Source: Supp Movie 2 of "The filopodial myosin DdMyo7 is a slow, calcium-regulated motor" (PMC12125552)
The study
The authors purify an artificially dimerized fragment of the DdMyo7 motor (shHMM-FD, GFP-tagged) from talin A null Dictyostelium cells and characterize its motor properties in vitro by single-molecule TIRF microscopy.

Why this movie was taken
It is an example full field of view of the motility assay. There are no cells. Red: tetramethylrhodamine-labelled, biotinylated rabbit skeletal actin filaments attached to the coverslip. Green: GFP-tagged motors. The standard motor solution holds 10 nM motor, 30 µM MgATP and excess purified light chains (CalA and CalB). That this is the standard assay on unbundled filaments, without added calcium, is inferred and not stated for this file. Single panel; yellow arrowheads are the authors' annotations marking selected spots. Printed clock 00:00 to 02:59, read as min:s; the methods give one frame per 3.5 s. Scale bar 5 µm.

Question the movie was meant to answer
How do individual motors behave on actin filaments over time, and does their position along a filament change?

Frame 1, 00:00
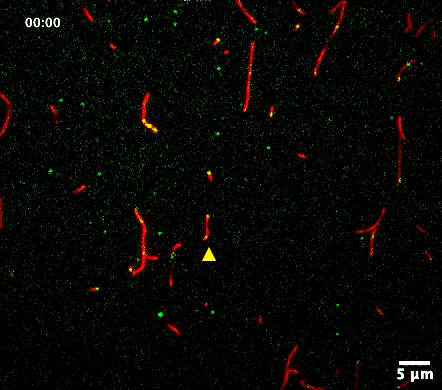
The system is a minimal motor-and-track reconstitution: GFP-tagged, forced dimers of the DdMyo7 motor in ATP buffer over rhodamine-labelled actin tethered to glass. In Dictyostelium, DdMyo7 is needed to make filopodia and concentrates at their tips. Each head binds actin, hydrolyses ATP and swings a lever arm, probably stiffened here by the added CalA and CalB. If the two heads step alternately, a dimer should move along a filament without letting go, most likely toward the barbed end, as most myosins do. The assay asks whether single dimers do this, how fast, and for how long.

At time zero, motors already occupy some filaments, but sparsely. Many filaments carry few or no detectable motors, while several short ones have GFP at one end, and the arrowed filament has signal near both ends. One bent filament is heavily decorated along one arm only, perhaps from clustered motors or a local difference in the actin. GFP spots away from actin are probably motors or aggregates stuck to the glass.

End-located motors could have walked there and paused, or simply landed there. Filament polarity is unmarked, so one frame cannot separate these; displacement along a filament would.

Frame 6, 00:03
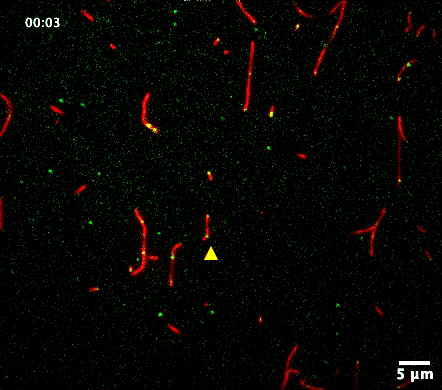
Over one frame interval most actin-bound motors stay put, as expected if this slow-stepping motor spends much of its ATP cycle bound to actin, though stuck or inactive motors would look the same. The GFP spots at the ends of two short filaments are still there. On the arrowed filament, the lower motor now sits perhaps 0.1–0.2 µm farther from the nearby end, toward the opposite end, and the authors' arrowhead shifts with it. This may be the start of a run, but a step this small needs confirming.

On the bent filament, the spot at the bend has gone while the rest of the arm stays decorated; that motor either detached or joined its neighbours. Some off-actin spots vanish too, so their attachment to glass is partly transient. Loosely tethered actin also swings, as the reoriented short filament shows, so displacement must be judged relative to the filament.

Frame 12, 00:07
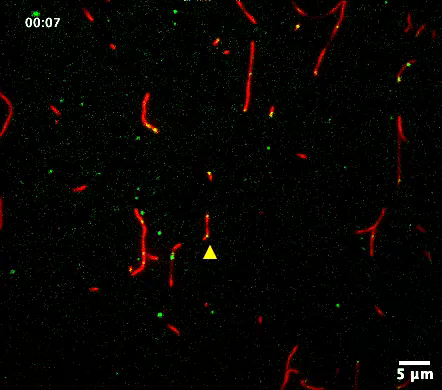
Motors are exchanging between solution, actin and glass, while the marked dimer has made only a very small advance. On the arrowed filament it keeps the ground gained at 00:03 and adds perhaps 0.05 µm, so it now lies about 0.2 µm from where it started. Motors that stay put scatter by about 0.05 µm between frames. The total shift is therefore probably real, while this last increment is not resolved. The dimer may be stepping slowly with pauses, as expected if each head spends a long time bound to actin.

Turnover is clearer. A GFP spot appears below the side branch of the long bent filament, probably a dimer landing from solution, although a short walk between frames is possible. The spot on the stem of the Y-shaped filaments was already there at 00:00 and stays. The bent filament's inner cluster dims while its outer spot stays, and the end spot on a short filament disappears. Detachment or bleaching could explain these losses. Several new off-actin spots show motors also sticking to glass, so not every immobile motor is necessarily an actin-bound one.

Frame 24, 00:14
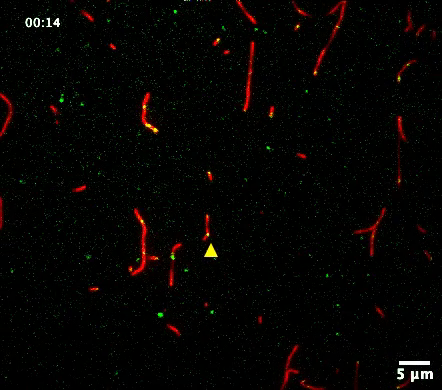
The marked motor looks like it is walking slowly. On the arrowed filament it moves another 0.2–0.3 µm toward the far end over two frame intervals, while both filament ends and the motor at the far end stay put. It has moved in one direction since the start, about 0.5 µm in 14 s. The pace of roughly 35 nm/s fits two heads alternating slowly on actin. Each single step is close to the tracking error, but the accumulated displacement is well beyond it.

Most neighbours hold position, and binding still turns over. A motor appears on the bare arm of the short bent filament, too far from the decorated arm to have walked there at this pace, so it probably landed from solution. Others dim, including the one at the arrowed filament's far end, which weakens without leaving.

A curved filament loses its middle stretch, probably by severing or by lifting out of the evanescent field.

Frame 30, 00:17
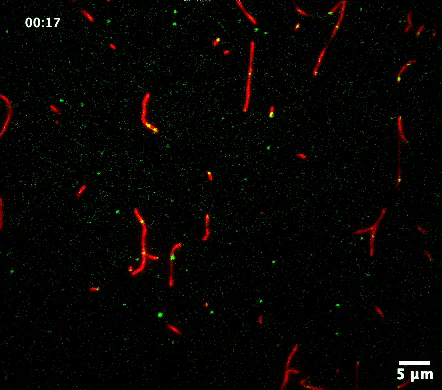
The marked dimer's run ends here: its GFP is gone from the arrowed filament, which remains intact, and the authors' arrowhead goes with it. Both heads probably released from actin, although bleaching would look the same. A walk to the far end is unlikely, since covering roughly 3 µm in one interval would need about 0.9 µm/s, against some 35 nm/s before. The run covered about half a micrometre in the 14 s seen, and the motor was already bound when recording began, so its full length may be greater. This suggests limited processivity, but one molecule proves little.

Other motors bind even more briefly. The one on the bare arm of the short bent filament disappears within about one interval of being seen, while the decorated arm keeps its GFP. Elsewhere, signal strengthens at one end of a short filament and midway along the long straight one, where a motor has sat since the start; a new landing or blinking could explain either. Spots stuck to glass turn over too.

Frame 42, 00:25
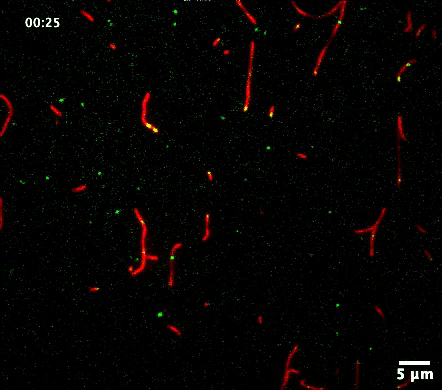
Motors gather at new sites while most of those already bound stay put. The clearest change is a bright GFP spot at one end of the long straight filament, where there was little before. A walk from the weak mid-filament spot is unlikely: that spot is still faintly visible, and covering nearly 6 µm in 7 s would need about 0.8 µm/s. One or more dimers probably landed at or near this end, so an end-located motor need not have walked there.

GFP also strengthens on the decorated arm of the short bent filament and at two sites on a curved one, suggesting repeated binding or brighter illumination. On another long filament the GFP appears about 0.8 µm farther along after one interval. Against the earlier 30 nm/s, a separate landing fits better than a run. The motor at one short filament's end fades, through release or bleaching.

The curved filament's middle stretch returns, so it had probably lifted out of the evanescent field; the severing I raised at 00:14 now looks unlikely.

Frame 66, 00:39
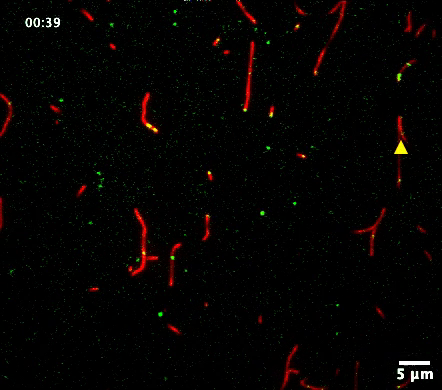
Binding and release continue while several motors hold their positions, so walking remains the exception. The motor midway along the long straight filament stays within about 0.1 µm of its starting point for 14 s, whereas the earlier 30 nm/s pace would have carried it about 0.4 µm. It may be inactive, caught on the glass, or dwelling strongly bound, or the signal may be successive dimers reusing one site.

GFP persists at that filament's end and at the ends of two short filaments. This fits motors held where the track runs out, but none was seen arriving by walking. A motor also appears at another short filament's end within one interval, probably from solution. The brightening patch at the curved filament's end suggests another landing or an aggregate.

Elsewhere, binding is brief: a motor near the top of the long bent filament is conspicuous at 00:35 and gone by 00:39. The authors' new arrowhead marks only faint signal near a fork, so movement there cannot yet be judged.

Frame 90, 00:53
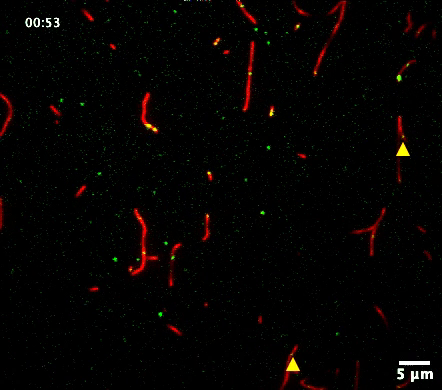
A second dimer appears to walk slowly. The marked motor near the fork shifts about 0.5 µm along the short branch toward its free end over 14 s. It moves a little in every interval, at roughly 35 nm/s, while the motor at the lower end of the main filament stays put. The pace matches the first run, which strengthens the case for slow alternate stepping of the two heads, although the branch can sway. A newly marked motor, on the forked filament at the field's lower edge, has barely moved in about 7 s; it may be dwelling or stuck.

Filament ends hold motors only temporarily. GFP at the long straight filament's end largely disappears soon after 00:39, while its mid-filament spot stays put and brightens. Another short filament loses its end signal by 00:53, whereas a neighbour's end signal dims and then recovers. This weakens my idea of motors being held where the track runs out; repeated landing and release, with some bleaching or blinking, fits better. A motor also landed on the short bent filament's bare arm at 00:50 and left within one interval.

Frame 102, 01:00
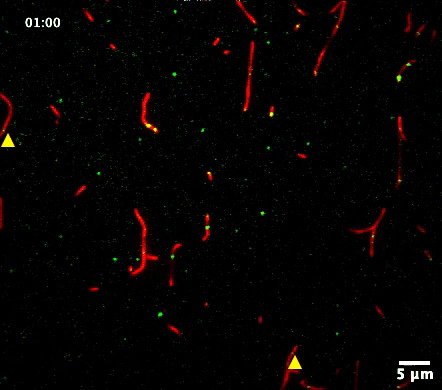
One slow run ends while another seems to begin. The marked dimer on the short branch gains about another 0.2 µm by 00:57, coming within roughly a micrometre of the branch's free tip, and its GFP is gone at 01:00. It may have released, bleached or blinked; actin still lies ahead of it. On the forked filament at the lower edge, the motor I called possibly stuck has moved about 0.2–0.3 µm toward the upper tip, shared between the two intervals. That makes stepping more likely, at roughly 35 nm/s, a rough figure from so few frames. A newly marked motor on the curved filament at the field's edge has no track yet.

Turnover continues around them. A motor lands midway along the filament arrowed at the start by 00:57. By 01:00 it lies just over 0.1 µm nearer the upper end, too little to call a step. The long-dwelling motor on the straight filament dims sharply, so even that stable signal is finite. Another short filament loses its GFP within one interval.

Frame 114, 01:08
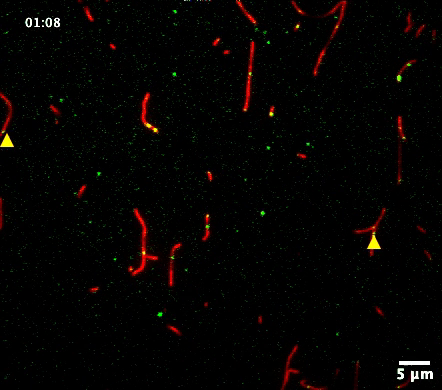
The slow walk on the forked filament at the lower edge has ended: its GFP is gone by 01:08, after little further progress at 01:04, while the actin remains. Release or bleaching would look alike, but another run of well under a micrometre fits limited processivity. On the curved edge filament, the marked motor shifts perhaps 0.2 µm along the actin in 7 s, compatible with slow stepping.

A second motor also advances on the filament arrowed at the start. Since landing at 00:57 it has moved about 0.25 µm toward the upper end, at roughly 25 nm/s. The first marked motor went the same way, as expected if the filament's polarity sets the direction.

On the Y-shaped filaments, GFP newly appears at the fork and is marked. Another spot lies just below it on the stem, where a motor had long held still; landings explain both more easily than a fast walk. On the short branch, GFP returns exactly where the walking dimer was last seen, so that motor may have blinked and stalled, or another bound there.

The straight filament's mid-length signal has recovered, so blinking, focus changes or rebinding fit better than lasting release.

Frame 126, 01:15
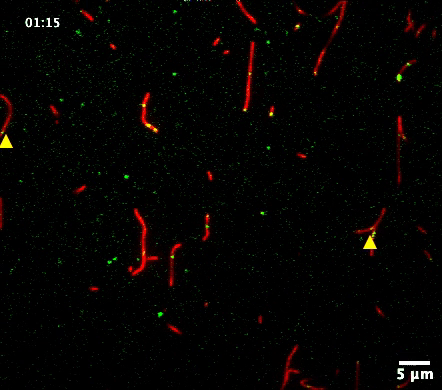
The marked dimer on the curved edge filament keeps advancing slowly. It gains another 0.15–0.2 µm in the same direction over two intervals, making about 0.4 µm in 14 s. That is close to the pace of earlier runs, so alternate stepping of the two heads now looks more likely than tracking error. On the Y-shaped filaments, the marked GFP at the fork moves about 0.4 µm toward the left-hand branch in 7 s, while separate signal stays on the stem. A dimer may be crossing onto another filament at the junction, but with several motors crowded there, identity is not secure. The motor on the filament arrowed at the start has paused.

Elsewhere, motors exchange. One appears on the short bent filament's bare arm by 01:15, probably another landing from solution, as the decorated arm is unchanged. The straight filament's end signal brightens, whereas GFP at the lower end of the right-hand filament is gone by 01:11. The curved filament's middle stretch vanishes again, which supports lifting out of the evanescent field rather than severing.

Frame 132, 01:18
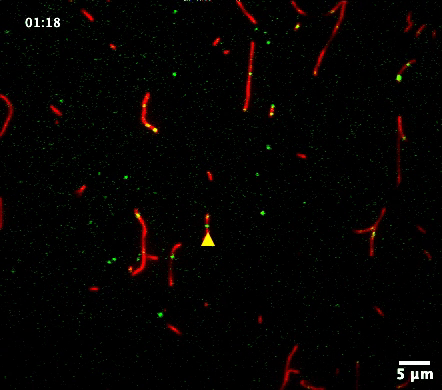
The slow run on the curved edge filament is over: the marked dimer's GFP is gone although the actin remains. It probably released or bleached, but it was already very close to where the filament leaves the imaged area, so it may instead have moved out of view. Its true run length is therefore unknown.

On the Y-shaped filaments, GFP stays on the upper stem, and the weaker spot at the junction lies closer to the fork's centre than at 01:15. The crossing I suggested then is neither confirmed nor excluded.

The newly marked motor, midway along the filament arrowed at the start, is the one that landed at 00:57. It has now moved about 0.35–0.4 µm toward the upper end in 21 s, under 20 nm/s on average, with a pause before a small advance now.

New motors keep landing. One appears at the opposite end of a short filament whose original end signal persists, so that motor did not simply walk across. Another appears near the top of the long bent filament within one interval. Occupancy at both ends of one filament again shows that end location alone does not reveal direction.

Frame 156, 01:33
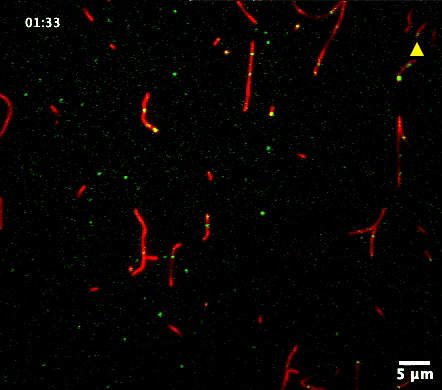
Motors mostly dwell or exchange over these 15 s, but one dim spot looks like a dimer changing tracks. GFP that appeared at the fork of the Y-shaped filaments at 01:08 now lies about 0.7 µm along, just onto the left-hand branch, having moved there in small, uneven shifts. That is close to 30 nm/s, so a dimer probably stepped from the junction onto the second filament, although replacement by others in this crowded place remains possible.

The marked dimer midway along its filament has almost stalled. It advances less than 0.1 µm here, after roughly 0.4 µm since landing at 00:57; it may be snagged or dwelling strongly bound.

On the short bent filament, the bare-arm motor stays still until 01:29, outlasting earlier visits there. GFP then lies about 0.8 µm nearer the bend at 01:33, which would need over 0.2 µm/s, so replacement by another dimer fits better. New signal near the long straight filament's upper end shifts back and forth, also suggesting separate landings, while its mid-length motor persists. The motor near the long bent filament's top is gone by 01:22.

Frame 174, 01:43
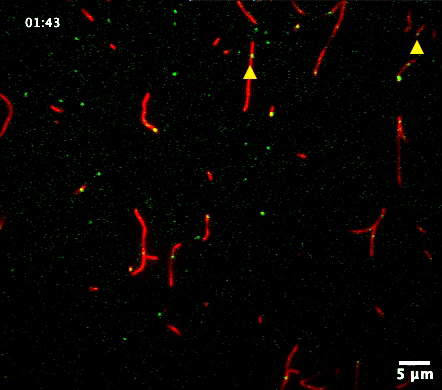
Turnover dominates, and no clear new walk has started. The marked motor in the field's upper corner moves only about 0.1 µm in 10 s, hardly more than a stationary motor's scatter, and its short filament keeps its place.

The slow dimer on the filament arrowed at the start is gone at 01:36, after nearly 40 s on actin and about 0.4 µm of travel; it released or bleached. On the long straight filament, the upper motor is gone by 01:36, then GFP reappears close to the same place at 01:43 and is newly marked. Since the site was empty for two frames, a fresh landing (or blinking) fits better than continuous occupancy. The mid-length motor holds still through 01:40, after which the arrowhead covers its position.

The short bent filament's bare arm is empty by 01:40, and its inner cluster fades by 01:43 while the outer end stays bright. That patch is therefore at least partly exchangeable or bleaching, not one permanent aggregate. New motors land on a short filament at 01:43 and on the forked filament at the lower edge by 01:36; the latter has not moved in 7 s.

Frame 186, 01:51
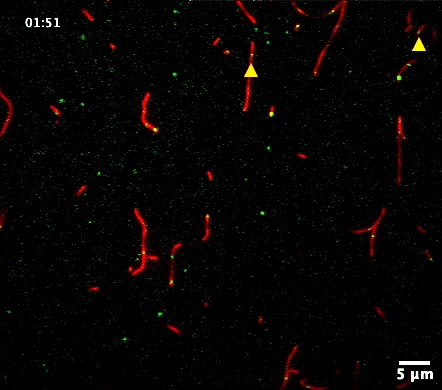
A slow walk now looks possible for the marked dimer in the field's upper corner. Its GFP lies about 0.3 µm closer to the upper end of its short filament, but nearly all of that came in one interval, when the spot also brightened. A few quick steps and a second dimer landing just ahead are both possible. On the long straight filament, the marked motor dims and shifts 0.1–0.2 µm toward the nearer, upper end. This could be the start of a run, but so small a shift is not enough to call one.

Elsewhere, binding stays patchy. The motor that landed on a short filament at 01:43 is gone one interval later, whereas the one on the lower forked filament has now held still for about 15 s. GFP builds up at the lower end of the hooked filament while its other motor, about 4 µm away, stays put, so this is probably a landing, not a walk. The short bent filament's inner cluster remains dim beside its bright outer end.

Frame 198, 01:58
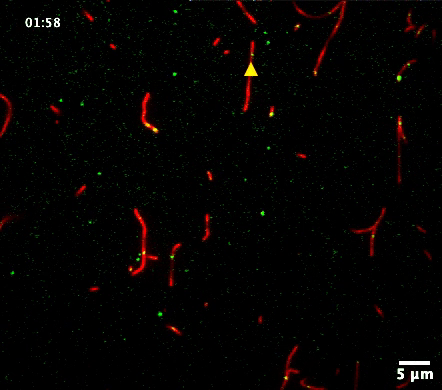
The marked motors slow or pause rather than leave. In the field's upper corner, the dimer gains little ground by 01:54, and at 01:58 the authors drop the arrowhead. Yet dimmer GFP still sits at almost the same place on the short filament, so the motor has probably paused and partly bleached or blinked. On the long straight filament, the marked motor adds only about 0.1 µm, but keeps its earlier shift toward the upper end. It has gained about 0.2 µm in 14 s, so very slow stepping remains possible.

Short-lived binding dominates elsewhere. The motor at the hooked filament's lower end is gone by 01:54, while the one nearer its bend persists. Several short filaments also lose end signal. A motor near the long bent filament's top is bright only at 01:54, whereas another lands midway along a short filament at 01:58. GFP brightens near the right-hand filament's upper end after a spot near its side branch disappears; covering that gap would need over 0.2 µm/s, so separate binding fits better. The short bent filament's inner cluster recovers strongly, supporting rebinding.

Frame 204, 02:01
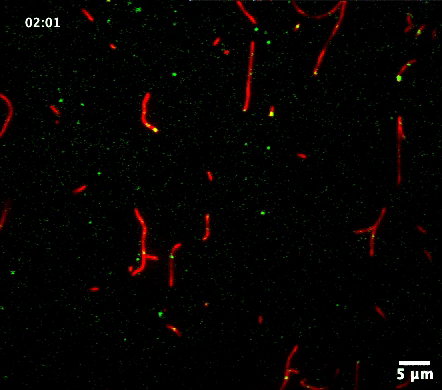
The marked dimer on the long straight filament dims but does not leave: weak GFP remains close to where it was, although the authors drop the arrowhead. It now lies nearly 0.3 µm nearer the upper end than at 01:43, under 20 nm/s on average. The mid-length motor on the same filament stays within about 0.05 µm of one site, so sway of the track does not explain the shift. This looks more like slow stepping with pauses than a motor simply stuck.

At the same interval GFP appears at this filament's lower end. Reaching it from the marked site, about 9 µm away, would need over 2 µm/s, so a separate dimer probably landed there.

In the upper corner, GFP on the short filament brightens again at the same part of the track, so that motor blinked or another joined it. The short bent filament's inner cluster dims while its outer end stays bright, again pointing to exchange or blinking. GFP near the right-hand filament's upper end fades after one interval. The motors on the Y-shaped stem and the lower forked filament hold still.

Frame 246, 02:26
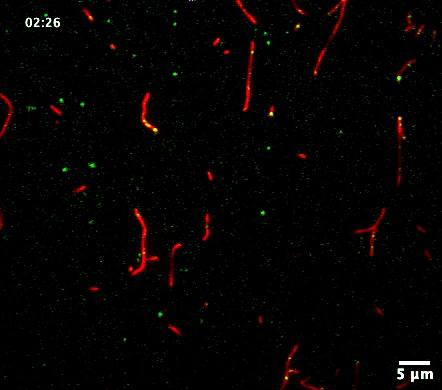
The dimer high on the long straight filament completes a slow walk and stops. From 02:01 to 02:12 its GFP moves on toward the upper end, making about 0.5–0.6 µm since 01:43, roughly 20 nm/s, then holds still. It stops more than a micrometre short of the tip, so it did not simply run out of track.

In the upper corner, GFP also creeps farther, to about 0.7 µm from its 01:33 position by 02:23, though its flickering may mean several motors. On the upper arm of the lower forked filament, a new motor shifts perhaps 0.2 µm toward the upper tip after 02:08. The first marked motor there went the same way.

Elsewhere, dimers land, dwell and release. The straight filament's mid-length signal fades sharply by 02:26, and GFP about 2 µm lower would require roughly 0.3 µm/s, so a separate landing fits better. GFP gathers at the right-hand filament's upper end from 02:12 and remains there. A small filament lights up at 02:16 and is empty at 02:19. Clusters form on the long bent filament near its side branch and lower end, then largely disperse.

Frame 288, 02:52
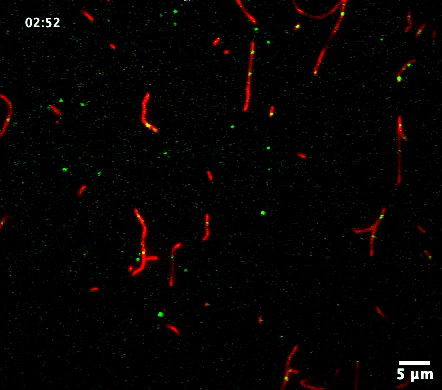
Dimers keep binding and releasing, and no new directional run is resolved. The clearest loss is at the outer end of the short bent filament: GFP there, present through most of the movie, is still bright at 02:48 but largely gone by 02:52, while signal near the bend remains. Even this long-held end is therefore not permanently occupied; release or bleaching both fit.

The right-hand filament also loses its bright end signal, leaving weaker GFP about 1 µm inward, so the stable end occupancy I described at 02:26 was temporary.

The long straight filament's mid-length site is occupied again by 02:37, consistent with rebinding or blinking, while its upper motor has stayed for about 40 s where its walk ended. A motor can thus move and then remain bound without moving. The lower forked filament's long-held motor has not moved in about 75 s, so it is probably snagged or inactive.

By contrast, several short filaments carry GFP for about one interval only, and a bright cluster at the hooked filament's lower end at 02:44 is gone by 02:52. A new motor on the Y-shaped filaments' right-hand arm probably landed there.

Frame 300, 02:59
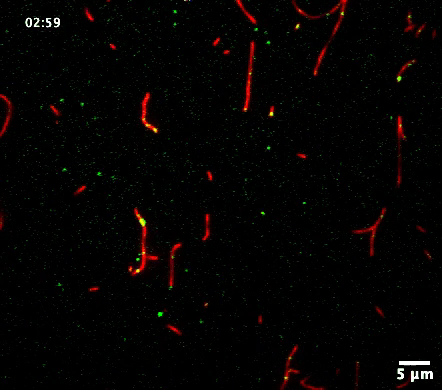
Dimers are still binding and releasing at the end of the movie, and no new run is resolved. GFP builds up at the upper bend of the long bent filament, from two spots at 02:55 to one large, bright patch at 02:59. That is too much for one ordinary dimer, so several motors or an aggregate probably landed there.

The outer end of the short bent filament is bright again by 02:55, so the loss I described at 02:52 was brief; rebinding or blinking fits better than a lasting release. On the long straight filament, the motor that had walked and stopped disappears after more than 70 s on actin, while the mid-length signal persists. New GFP at its lower end would need over 1 µm/s to have come from the nearest spot, so it probably landed. The lower forked filament's motor still holds after over 80 s.

Overall, position changes in a minority of motors, at roughly 20–35 nm/s over less than a micrometre. Motors tracked on the same filament moved the same way, although unmarked polarity leaves the actual direction untested. Most motors dwell or exchange.

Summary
Each motor is a forced dimer of DdMyo7 that binds actin with two ATP-driven heads. If the heads alternate, the dimer can step along a filament before both release. The movie shows mostly binding, dwelling and release, with a minority of slow runs of about 0.3–0.7 µm, at roughly 20–35 nm/s. Marked dimers advance on the arrowed filament (00:00–00:14, about 0.5 µm), the short branch (00:39–00:57, 0.7 µm), the lower forked filament (00:50–01:04, 0.3 µm) and the curved edge filament (01:00–01:15, 0.4 µm). A second motor on the arrowed filament (00:57–01:33, 0.4 µm) slows as it goes, and one high on the straight filament moves 0.5–0.6 µm (01:43–02:12), then stops. Less securely, GFP crosses from the fork of the Y-shaped filaments onto the left branch (01:08–01:36) and creeps along the upper-corner filament (01:33–02:23). Runs end by release, bleaching, leaving view or a long stall. Other motors never move: one on the lower forked filament holds from 01:36 to the end, so it may be strongly bound, snagged or inactive. Many appear for only one frame interval, probably after landing from solution. Several signals fade and return, pointing to rebinding or blinking, and motors also stick to glass.

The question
Yes, for a minority of motors. Each advance is only about 0.1 µm per frame, but accumulated shifts reach several tenths of a micrometre, against roughly 0.05 µm of scatter for motors that stay put, such as the straight filament's mid-length one. These fit slow, short processive runs. The same kind of tracking in the paper's Movie 1 follows a clear run of about 1.9 µm at roughly 45 nm/s. Most motors hold position or exchange, and larger jumps fit separate landings better. With polarity unmarked, the direction relative to the barbed end is untested. The few runs, mostly selected by the authors, sometimes under way before recording and possibly cut short by bleaching, cannot give a reliable speed, run length or moving fraction.

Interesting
1. Motors on the same filament move the same way. Two dimers on the arrowed filament, about 40 s apart, both head for its upper end, and the two that move on the lower forked filament's upper arm both head for its tip, the second by only about 0.2 µm. This is expected if actin polarity sets direction, but two pairs are few. Polarity-marked filaments would test it.

2. Some actin sites are used repeatedly. The straight filament's mid-length site dims and recovers within about 0.05 µm of one place through the movie. On the short branch, GFP returns at 01:08 where the walking dimer vanished, and mostly stays. A short filament below the straight one keeps GFP at the same end in almost every frame, missing at 00:50. A filament defect, overlap or glass contact could trap motors or favour binding; blinking is an alternative. Confidence is moderate for recurrence, low for cause. Washing out motors and adding differently labelled ones would help.

3. One arm of the short bent filament stays mostly decorated while the other binds motors briefly. Motor clustering, cooperative binding or bundled actin could explain this. The asymmetry is clear, its cause uncertain. Titrating motor, counting bleaching steps and measuring actin intensity would help.

